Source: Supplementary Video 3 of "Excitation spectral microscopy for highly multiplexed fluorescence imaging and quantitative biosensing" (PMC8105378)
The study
The authors image several fluorophores with overlapping spectra in one wide-field microscope. They keep one fixed emission band, switch the excitation wavelength at each camera frame, and computationally unmix the signal at every pixel into separate fluorophores.

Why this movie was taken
It tests fast imaging of four targets in a live, otherwise untreated COS-7 cell. Labels are tdTomato-ER3 (endoplasmic reticulum, ER), Mito-PhiYFP (mitochondrial matrix), SYBR Green (mitochondrial DNA) and LipidSpot 488 (lipid droplets). In the single overlay panel, the colours appear to be yellow for ER, red for mitochondria, cyan for mitochondrial DNA and magenta for lipid droplets; this is inferred from the figure's arrowhead colours, and overlapping signals may look white or mixed. Four excitation wavelengths were cycled at 240 camera frames per second, giving one four-colour image every 16.7 ms. The printed clock runs from -3.000 s to 3.000 s; zero is the time point of a figure panel, not a treatment. Scale bar 5 µm.

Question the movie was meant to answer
What changes in position or shape, if any, can be seen in the four labelled structures on this time scale, and are any of them related between structures?

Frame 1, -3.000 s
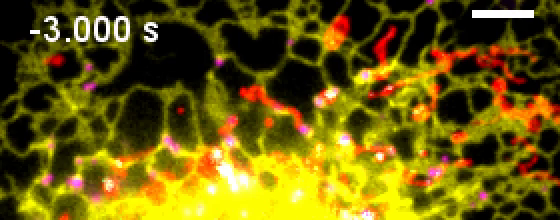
This is the edge of a living, untreated COS-7 cell, where the ER spreads into a thin sheet of cytoplasm as one continuous membrane network. In such cells, tubules are drawn out along microtubules by motors or by hitching to moving organelles, and are fused into three-way junctions by atlastins. Mitochondria travel the same tracks, carry their DNA in compact nucleoids and touch the ER at contact sites known to mark division and nucleoid replication. Lipid droplets bud from the ER and often stay attached. Sampling all four every 16.7 ms should show whether their movements are independent or coupled, though co-movement alone would not prove a tether.

At the start the ER is intact: tdTomato-ER3 outlines polygonal meshes of tubules with a few denser patches, merging into a crowded mass, probably the thicker perinuclear cytoplasm, where overlap hides individual contacts. PhiYFP-labelled mitochondria range from branched threads to short, isolated bodies, so the population is mixed in shape, with no sign of wholesale fragmentation. Many LipidSpot droplets lie on or beside ER strands; in the close-up, a round droplet and, below it, an elongated structure that is probably two touching droplets sit along the network, and a short mitochondrion abuts the rim of a mesh. Mixed-signal spots on some mitochondria are probably nucleoids, but stacked organelles could look alike. One frame cannot show motion.

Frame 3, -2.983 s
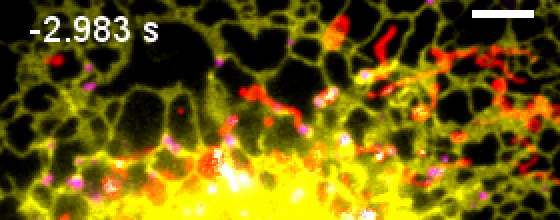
The four organelle systems hold their arrangement over this single 16.7 ms step, as the biology predicts. A motor walking at about 1 µm/s, a typical speed measured in other cells, would carry a mitochondrion or droplet only some 17 nm in this time, well below what light microscopy shows directly. In the close-up, the ER keeps the same junctions and open meshes, the short mitochondrion still abuts the rim of its mesh, and the LipidSpot droplets stay beside the same ER strands. The slight differences in brightness along the tubules and in the crowded region are no more than frame-to-frame noise, perhaps with some thermal jiggling of membrane, so they do not indicate remodelling.

Stillness this brief cannot separate tethered organelles from free ones: even an untethered droplet in crowded cytoplasm would probably diffuse too little to notice. Coupling has to be judged from displacements that build up over many frames.

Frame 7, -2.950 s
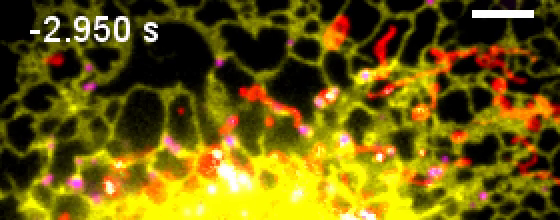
Over this further 33 ms, the four organelle systems again keep their layout. The ER retains its junctions and open meshes, the short mitochondrion still sits at the rim of its mesh, and the round LipidSpot droplet and the elongated probable pair below it hold their places on the neighbouring strands. Even a steady motor run at 1 µm/s would have added only about 33 nm, so this does not show that these organelles are paused or tethered.

A still ER outline need not mean still contents. tdTomato-ER3 is a lumenal marker, and in other work on COS-7 cells lumenal proteins crossed tubules at a mean of about 45 µm/s (PMC11643642). Such flow would be invisible here because the lumen is labelled throughout. The ER streak in the dense patch below the droplets looks slightly more concentrated at one spot, possibly from local membrane or lumenal fluctuation, but the change is too close to noise to count as remodelling.

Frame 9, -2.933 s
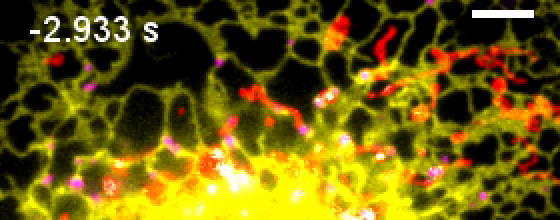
The four organelle systems still show no resolvable displacement over this 16.7 ms step. The short mitochondrion stays against its mesh rim, and the round LipidSpot droplet and the probable pair below it remain on the same ER strands. The concentrated ER spot noted earlier now looks more spread along its streak, and a small mesh beside it looks clearer. This favours a passing fluctuation or noise over new membrane being laid down there.

A short ER spur points into the mesh to the left of that patch, neither lengthening nor fusing across. It could be a growing tubule, a retracting one or a stable stub, and only a longer sequence can tell.

Near the crowded region, the mixed-signal spot on one compact mitochondrion goes from nearly solid to mottled. A nucleoid, being DNA packaged with TFAM, would not be expected to disperse this quickly, so noise in the unmixed signal or slight movement in depth is likelier.

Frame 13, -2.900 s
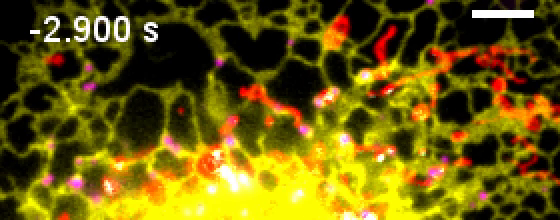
The ER and its associated organelles still hold their layout, now 0.1 s into the recording. A steady run at 1 µm/s would by now total about 100 nm, roughly the size of one image pixel, so sustained fast transport is only beginning to become detectable. The short mitochondrion remains at its mesh rim, and the round LipidSpot droplet and the probable pair keep their places beside the ER. The spur still ends blindly inside its mesh, with no clear growth, retraction or fusion.

The dense ER streak is again concentrated at its junction, so its earlier spreading was reversible, as expected of noise or a small membrane or lumenal fluctuation. The mixed signal in the compact mitochondrion near the crowded region has also gathered back into a tighter spot. That supports the earlier view that its nucleoid did not disperse, and that unmixing noise or slight movement in depth altered its appearance. No coupled movement between organelles is evident yet.

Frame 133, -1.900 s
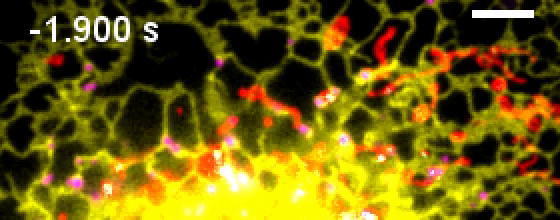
Over a full second, the four organelle systems mostly hold position, which is more informative than the earlier short steps. A continuous 1 µm/s run would now have covered about 1 µm, yet the short mitochondrion remains at its mesh rim, and the round LipidSpot droplet and the probable touching pair beside the same ER strands. Sustained fast transport is therefore unlikely for these organelles during this interval. They could be tethered, paused or confined by crowding; shared stillness cannot tell which.

The ER keeps its main junctions while a few tubules bend and mesh outlines shift slightly, probably through thermal fluctuation and small changes in tension. The spur still ends blindly without crossing its mesh, which favours a stub or paused tubule over steady extension.

The probable nucleoid in the compact mitochondrion near the crowded region drifts about 0.2 µm but stays ringed by PhiYFP-labelled matrix, as expected if mtDNA is held inside its mitochondrion. Some threads in the branched group change contour slightly; bending or movement in depth could explain this, and no clear fission or fusion is visible.

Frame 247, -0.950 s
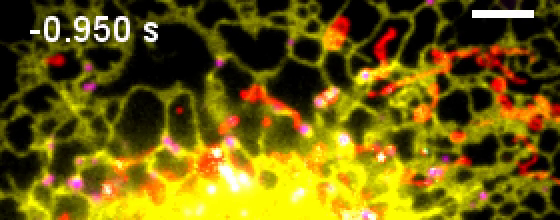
The peripheral organelles stay in place for nearly another second, so about two seconds of recording now show little net displacement here. The short mitochondrion still sits against its ER mesh rim, and the round LipidSpot droplet and the elongated pair below it keep their spacing beside the same strands. This long stillness argues for confinement, by ER attachment or by the surrounding cytoskeleton, but stationary pairs cannot show which.

The ER also keeps its main junctions, with only small changes in tubule curvature. The spur still ends blindly: tubules pulled by motors in other cells extend at tenths of a µm/s or more, so a stable or stalled stub is increasingly likely. The dense patch now looks like a straighter strand beside clearer small gaps, but similar flicker occurs between neighbouring time points. It could be clustered tubules or a sheet pierced by tiny holes, both described in COS-7 cells by super-resolution imaging (PMC6314542), fluctuating below the resolution limit.

The branched mitochondrion bends subtly without clear fission or fusion.

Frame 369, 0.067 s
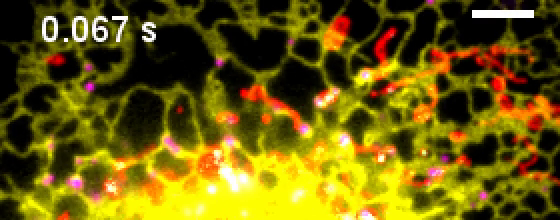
The elongated LipidSpot structure beside the small mitochondrion has probably just become one droplet, by coalescence of a touching pair. It stays elongated through 0.000 s, is round and about one and a half times brighter at its peak by 0.017 s, and remains so to 0.067 s. It sits near the old pair's midpoint with the summed signal essentially kept, as expected if both cores joined rather than one droplet leaving. Once the phospholipid monolayers connect, surface tension should round such small oil droplets in well under a frame, so forming the connection was probably the slow step. Rotation of a still-separate pair into depth could look similar but is less likely. The adjacent ER, upper droplet and mitochondrion barely change.

Two slower changes came first. The short mitochondrion below the branched one's left end turned, from about -0.9 to -0.2 s, from oblique to nearly parallel with the crowded region's edge, while the droplet at its outer end stayed put. Beside another elongated droplet pair at the crowded region's margin, the ER wall of a small mesh opened between about -0.8 and -0.4 s and left a blunt stub. This looks like a tubule breaking or retracting, though movement out of focus could contribute.

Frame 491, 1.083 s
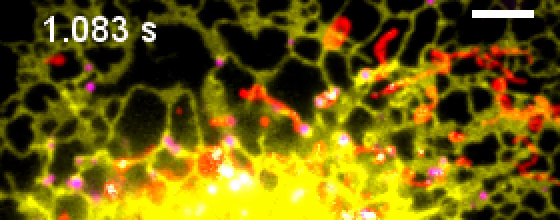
A small LipidSpot droplet steps about 0.3 µm toward a droplet cluster beside a short mitochondrion, and ER gathers where it lands. The droplet had held still at the edge of an ER opening since the start; it moves between about 0.35 and 0.47 s, the tdTomato-ER3 signal at the landing site roughly doubles within about the same tenth of a second, and it stays high. This is the clearest ER-droplet relation so far. A moving ER tubule carrying the droplet, or the droplet dragging attached ER, would both fit, and no fusion with the cluster is shown.

The coalesced droplet has stayed round and bright for a full second, which strengthens the case for fusion: a pair merely rotated into depth would probably have shown two lobes again. The mitochondrion below the branched one's left end keeps its near-parallel orientation but slides about 0.5 µm along its own axis, while the droplet at its end stays in place, so any contact between them is not rigid.

Elsewhere the ER flexes: a wall of a tall mesh shifts by about 0.15 µm, probably under changing tension, and the spur still ends blindly.

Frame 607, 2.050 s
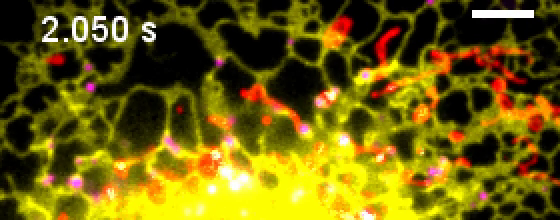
A compact mitochondrion at the crowded region's edge separates from the neighbour it was joined to or touching. A thin PhiYFP-labelled strand links the two at 1.083 s, weakens from about 1.4 s and is gone by 2.050 s, apparently drawn back into the neighbour. Each body keeps a probable nucleoid; the compact one's moves about 0.3 µm inward while still bordered by matrix, so its mtDNA travels with the mitochondrion. Scission of a narrow bridge would give this, but so would the parting of two mitochondria that only touched, and movement in depth could exaggerate the gap.

The short mitochondrion below the branched one's left end has gone on turning the same way. It was oblique, then nearly parallel with the crowded region's edge, and is now tilted opposite to its starting angle. The droplet near it stays almost in place, which argues against a rigid link but allows a flexible contact or simple proximity.

The coalesced LipidSpot droplet remains single and round after two seconds. The droplet that stepped toward its cluster stays there without visibly merging. The ER keeps most connections, and its spur still ends blindly, favouring a stub.

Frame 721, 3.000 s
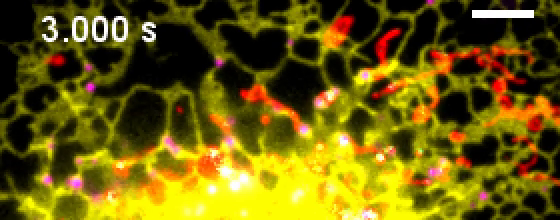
A second pair of LipidSpot droplets probably coalesces, at an ER junction on the crowded region's margin. The pair, beside the blunt ER stub left by the earlier loss of a mesh wall, stays elongated through 2.517 s and is round and about one and a half times brighter at its peak from 2.533 s, with its summed signal essentially kept. This repeats the first fusion, whose product is still single and round after three seconds, so rotation into depth becomes a less likely account of both. The stub changes little at the moment of fusion, so the ER is not shown to drive it.

The short mitochondrion below the branched one's left end now lies steeply oblique, about a right angle from where it began, with its inner end pointing toward a second droplet; both droplets shift little. The compact mitochondrion's nucleoid moves a further 0.3 µm into the crowded region with what remains visible of its matrix. In the outer meshes, two neighbouring mitochondria have pushed their tips outward by 0.2 to 0.3 µm since about 1 s.

Overall, most ER junctions persist and its spur still ends blindly, while droplets fuse and individual mitochondria turn, separate or extend. Most neighbouring organelles do not move as rigid pairs.

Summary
In this untreated COS-7 cell, the ER forms a tubule network with mitochondria and lipid droplets lying along or between its strands. From -3.000 to -2.900 s nothing moved resolvably. Through 3.000 s most ER junctions persisted while mesh walls flexed and a blind spur neither grew nor fused, but one small mesh near the crowded region lost a wall between about -0.8 and -0.4 s. Most mitochondria and droplets stayed confined, by attachment, pausing or crowding.

Two pairs of touching LipidSpot droplets probably coalesced, one between 0.000 and 0.017 s and one between 2.517 and 2.533 s. Another droplet stepped about 0.3 µm to a cluster at 0.35 to 0.47 s without merging. The short mitochondrion below the branched one's left end turned through roughly a right angle, always the same way, from about -0.9 s. A compact mitochondrion lost the thin strand joining it to a neighbour between about 1.4 and 2 s and moved inward with its nucleoid.

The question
On this time scale, ER tubules flex and occasionally lose a connection, droplets step and fuse, and mitochondria rotate, slide, separate or extend their tips by tenths of a micrometre.

Some changes are related. ER signal at the landing site roughly doubled within about a tenth of a second of the droplet's step, and stayed high. The probable nucleoid in the compact mitochondrion moved with it, about 0.9 µm net over six seconds, mostly after 1 s, so mtDNA travels with its mitochondrion; its position within the matrix is harder to judge in an overlay. By contrast, the turning mitochondrion slid past a nearly stationary droplet, so no rigid coupling exists there. Shared stillness elsewhere cannot prove tethering.

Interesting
1. Both droplet pairs rounded up within one image and kept their summed signal, which favours direct coalescence over slow lipid transfer. A companion recording from this study, captioned as ER-mediated fusion, shows the same abrupt rounding. In other work, phosphatidylcholine-rich monolayers resist fusion (PMC12692553) and blocking phosphatidylcholine synthesis makes droplets coalesce (PMC3913038). Confidence is fairly high; fast volumetric imaging should show volume conserved, and altering phosphatidylcholine supply would test monolayer control.

2. The rotating mitochondrion turned while shifting only about 0.5 µm, and its inner end finished pointing toward a second droplet. It may pivot about a flexible contact or be pulled unevenly by the cytoskeleton. The turn is certain, the cause unknown. Imaging microtubules, actin and a contact-site reporter, with nocodazole or latrunculin, would separate these.

3. The compact mitochondrion and its neighbour each kept a probable nucleoid as they parted. This could be scission of a narrow bridge or two mitochondria losing contact. Confidence is low, because the bridge lay beside crowded cytoplasm; a Drp1 reporter and matrix photoactivation would decide.

4. A tiny PhiYFP-labelled body stayed inside a tall ER mesh, apparently clear of its walls, shifting less than 0.2 µm. Something other than visible ER, perhaps cytoskeleton, may hold it, though contacts above or below could be missed.

